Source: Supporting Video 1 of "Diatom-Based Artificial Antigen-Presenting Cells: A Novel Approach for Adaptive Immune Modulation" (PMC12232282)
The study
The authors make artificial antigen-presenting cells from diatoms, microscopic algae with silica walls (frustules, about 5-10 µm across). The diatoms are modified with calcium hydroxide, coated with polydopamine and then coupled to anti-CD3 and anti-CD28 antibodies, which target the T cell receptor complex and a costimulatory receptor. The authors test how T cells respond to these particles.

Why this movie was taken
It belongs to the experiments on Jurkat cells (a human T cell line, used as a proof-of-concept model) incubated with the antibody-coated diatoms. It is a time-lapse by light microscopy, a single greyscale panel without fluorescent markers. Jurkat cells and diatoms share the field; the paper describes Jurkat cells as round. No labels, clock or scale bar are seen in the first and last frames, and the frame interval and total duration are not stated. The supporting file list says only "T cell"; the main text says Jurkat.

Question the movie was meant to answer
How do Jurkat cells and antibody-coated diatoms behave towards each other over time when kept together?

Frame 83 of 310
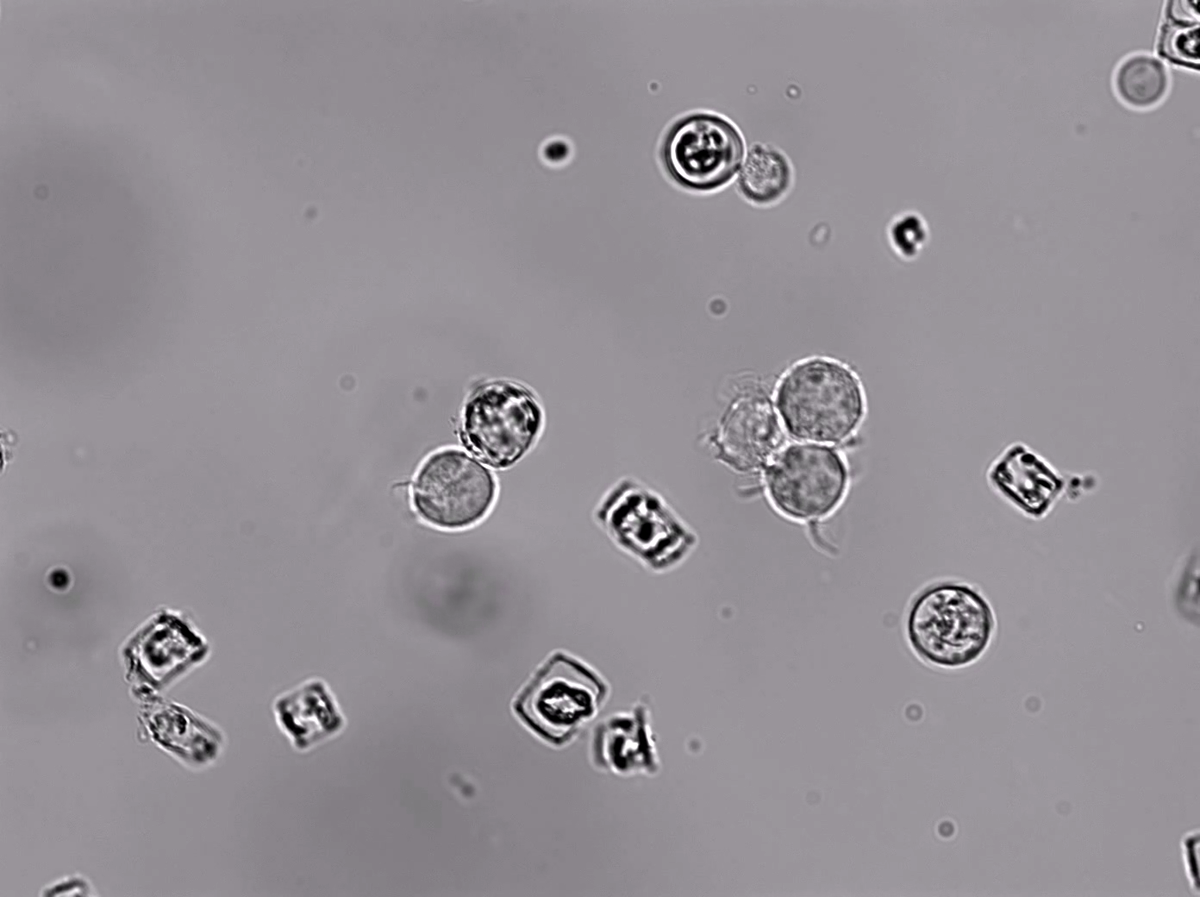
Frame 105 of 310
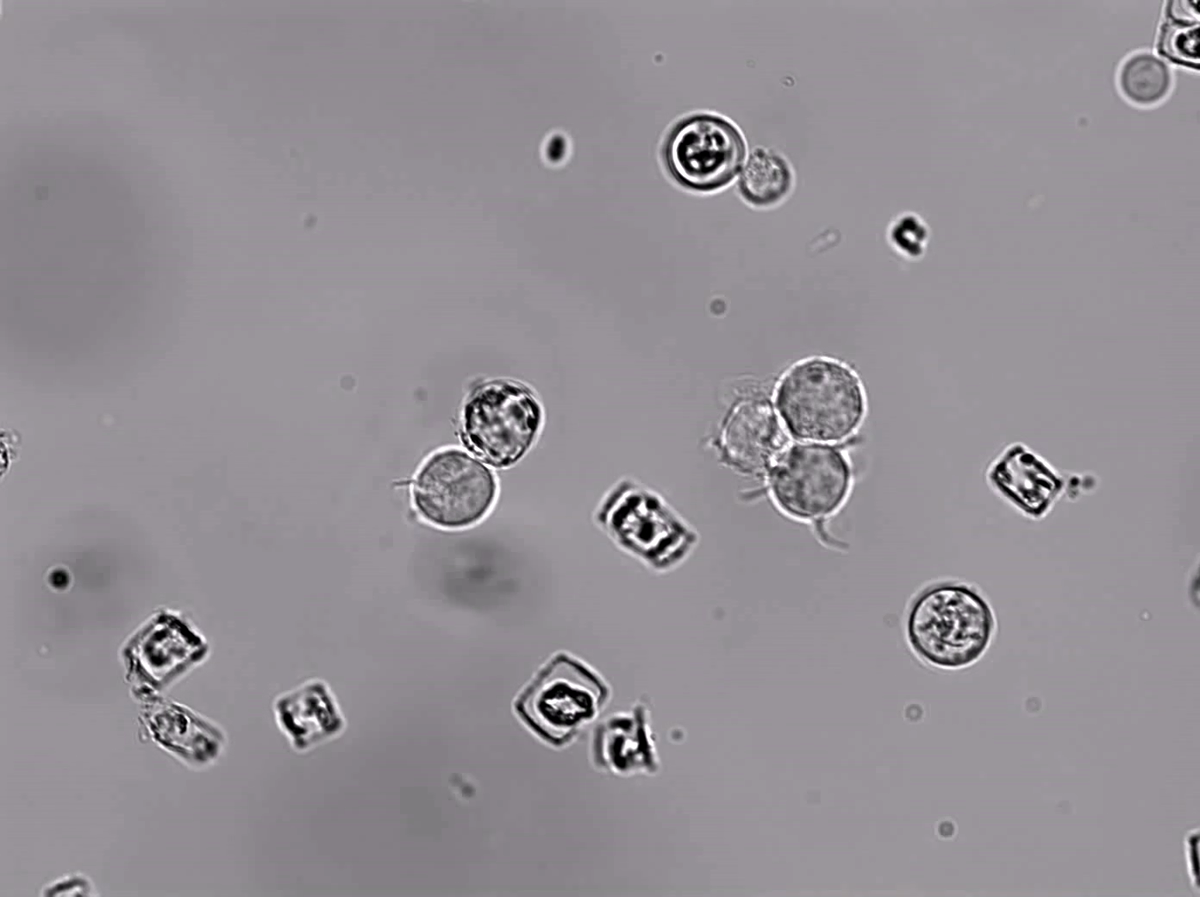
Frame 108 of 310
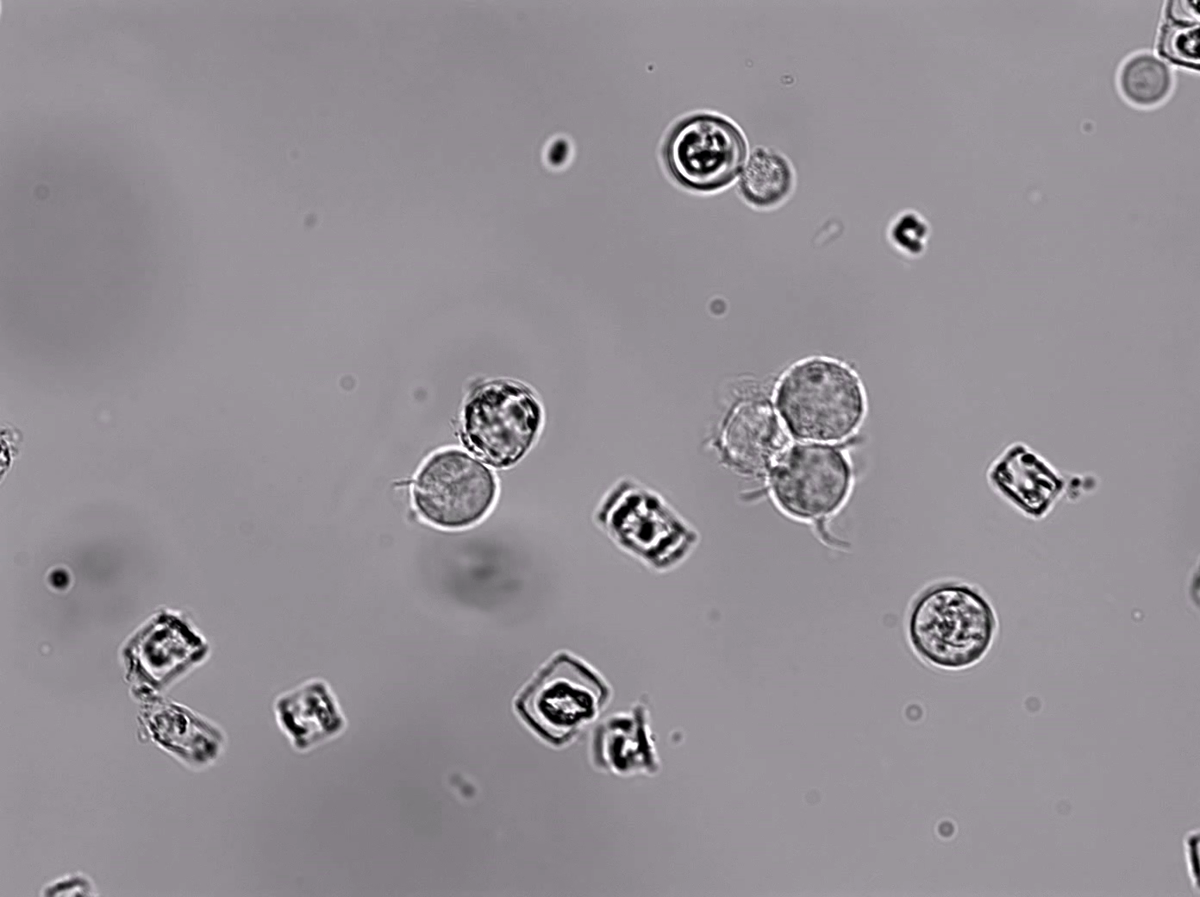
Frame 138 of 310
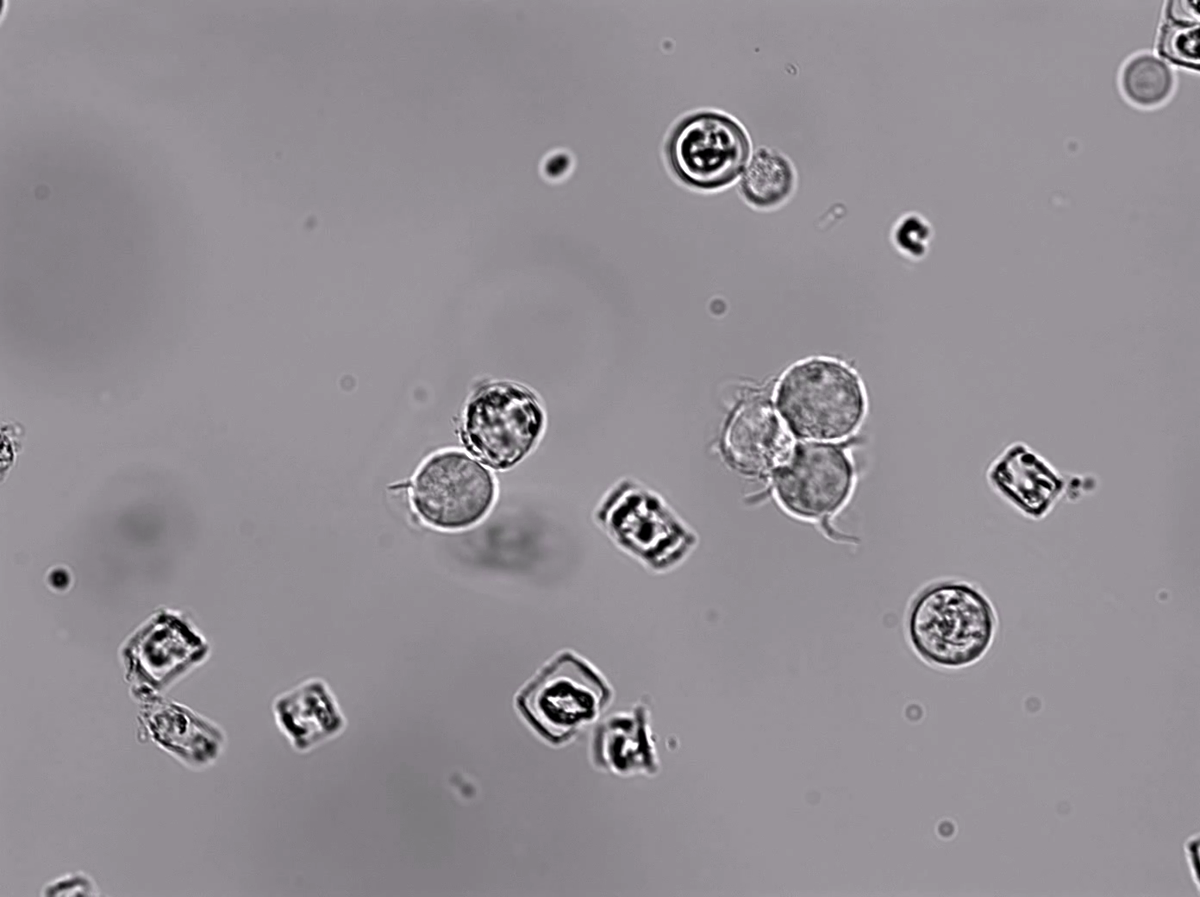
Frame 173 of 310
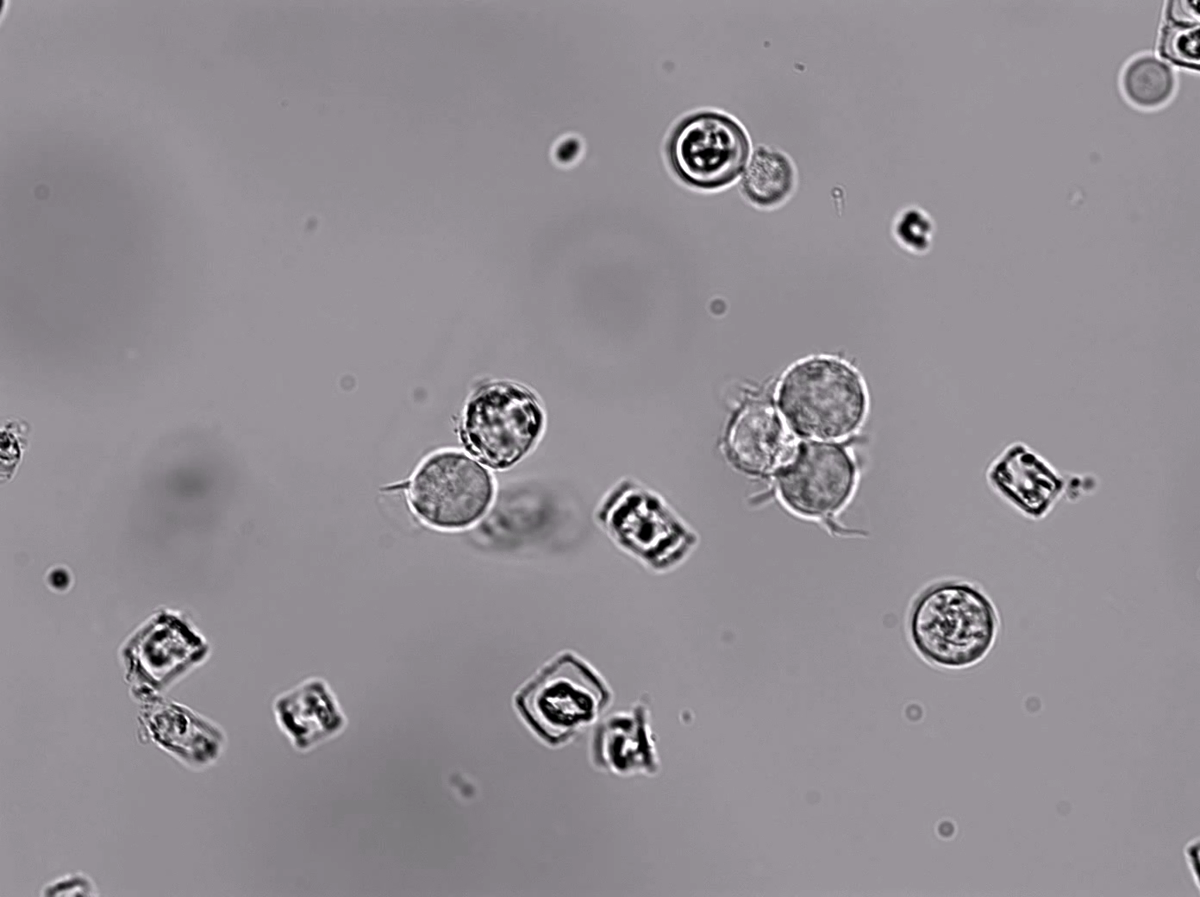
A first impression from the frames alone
Paired T cell becomes drop-shaped away from both contacts, its fine process opening into a wedge with two straight prongs. Seen: one fine process reaches steadily farther out, forks by about frame 224 and ends as a tapered cap with a straight spike and a second prong. The round body hardly moves and the junction with the partner stays narrow. Inference: the cell could be polarising with a rear-like (uropod-like) pole opposite its contacts, which would be a shape response that an analysis limited to the contact would miss. A small roll bringing an existing fold into profile remains a serious alternative.

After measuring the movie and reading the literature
T cell's side spikes shift and its edge tapers
One T cell (1 of 1 measured for this change) gains a small tapered, spiky cap on its free side, but spikes were there from the first frame, and a neighbouring cell with no visible diatom contact also has a moving spike, so the movie does not show a cell polarising away from its contacts.

What could not be tested comes first. There is one movie, one cell with this change, no uncoated-diatom control, no label, no z-stack and no clock. Cause and mechanism are therefore untested.

Seen: 1 of 1 cell measured ends with a tapered, pronged cap on its free side. Its body barely moves, focus is broadly matched before and after brief jumps, and no frames repeat. Cap area rises from 187-462 px2 in frames 1-131 to 582-750 px2 in frames 231-291. The outline change is real.

The story of one process that lengthens and forks is not what the pixels show. At frame 1 the left edge already has an upper double prong and a lower prong. In a view unwrapped around the cell, the upper prong reaches from about 63 to 79 px by frame 205 and then blurs and shortens to 66 px. The final long spike starts as the faint edge of a veil-like line and sharpens later. The lower prong becomes a dark ringed dot, as a rod seen end-on might. I infer that prongs pivot through the focal plane and are partly remodelled. Base area and spike reach do increase, which counts against pure pivoting.

Does the whole cell roll? Most granules move about 2 px per 60 frames without a common direction, and two regions keep 0.81-0.86 texture match to frame 150, above simulated rolls of 30-45 degrees. But other regions fade to near unrelated-cell levels, and the trio's upper cell loses as much texture. So the texture cannot single out a roll or a local flow here, and a roll of about 20 degrees or less stays open.

Polarisation away from contacts is poorly supported. The reach grows while the arriving diatom is still out of focus. In 1 comparison cell, which touches cells but no visible diatom, a prong swings about 30 degrees from frame 83 to 310, with a veil and widening base seen by eye. Its reach falls from 79 to 65 px, so it matches in kind and not in direction. One cell is not a frequency.

The source paper uses the movie only for interaction; Figures 4, 6, 7 and 9 and the supplement do not mark or measure a free pole. The nearest paper opened reports that TCR engagement removes a stable uropod and yields multiple protrusions. What remains is an anecdote: mobile T cell surface processes in changing projection, with some growth possible. Labelled actin or membrane in z-stacks, beside uncoated diatoms, would decide.

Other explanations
(a) True growth of a protrusion unrelated to contact, about 20%. For: base area and reach rise. Against: the first prong later shortens and blurs, prongs predate the rise.
(b) Whole-cell roll bringing an existing fold into profile, about 20%. For: prongs change focus, ringed dot, feature moving to the rim, middle and upper-right texture falling to near unrelated-cell level (0.41-0.56 at frame 110). Against: most granules move about 2 px per 60 frames without a common direction; left-upper and right-lower texture still match 0.86 and 0.81 at frame 150, whereas simulated rolls of 30-45 deg give about 0.25-0.8 by region. A rigid radial rod going from 63 to 79 px would need about 37 deg. A roll of about 20 deg or less is not excluded. The tracker picked up a visible in-plane turn but was not shown to detect a real out-of-plane one; only simulation covers that.
(c) Uropod-like polarisation away from contacts, about 4%. For: position and drop shape in 1 cell. Against: prongs predate the diatom, a comparison cell without diatom contact also has a moving prong, no translocation, no marker.
(d) Focus artefact or volume shift, about 1%. Focus is matched; body radius falls from 38.6 to 36.5 px, but the trio's upper cell falls too (42.6 to 40.9), so this is not evidence for volume moving into the cap.

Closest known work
Nearest opened: PMC2928276 (passages): TCR engagement, including by anti-CD3 beads, inhibits T cell polarity and gives multiple lamellipodial protrusions without a stable uropod. Same: TCR-stimulating particles and changing protrusions. Differs: T cells migrating on ICAM-1, beads, no diatoms. It speaks against expecting a uropod. 
PMC2211399 (opened passages): ZAP-70 activity at the synapse and the opposite 'antisynapse' pole; a molecular signal, not a shape.
PMC3619129 (opened passages): ERM proteins in chemokine-induced uropods; no particle contact.
PMC2653282 (opened): antibody-coated colloids with Jurkat cells; the searched passages gave nothing on free-pole shape.
PMC12318239 and PMC6167458 (search openings only): T cell microvilli and membrane ultrastructure; a resemblance.
Left as new: only one anecdotal view of moving prongs on 1 Jurkat cell beside coated diatoms.

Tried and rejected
Summed optical flow: too noisy and crossed by focus jumps. First granule tracker: no output, replaced by a check, where control crops were partly off-centre and one interval of the trio cell jumped. Lower-prong automated reach: picked up background spots. Body shrinkage as evidence: rejected, the trio cell shrinks too. Special texture loss in the target: rejected as a sign of roll or local flow, because the trio's upper cell decays as much or more (frame 60 to 150: 0.39-0.78 against 0.37-0.86; to 310: 0.29-0.60 against 0.31-0.69). Texture test on the trio's lower cell: failed, the circle fit wandered off; the separate prong measurement followed that cell from frame 83 only, earlier frames were discarded. The roll simulation assumes a depth of field and random texture.

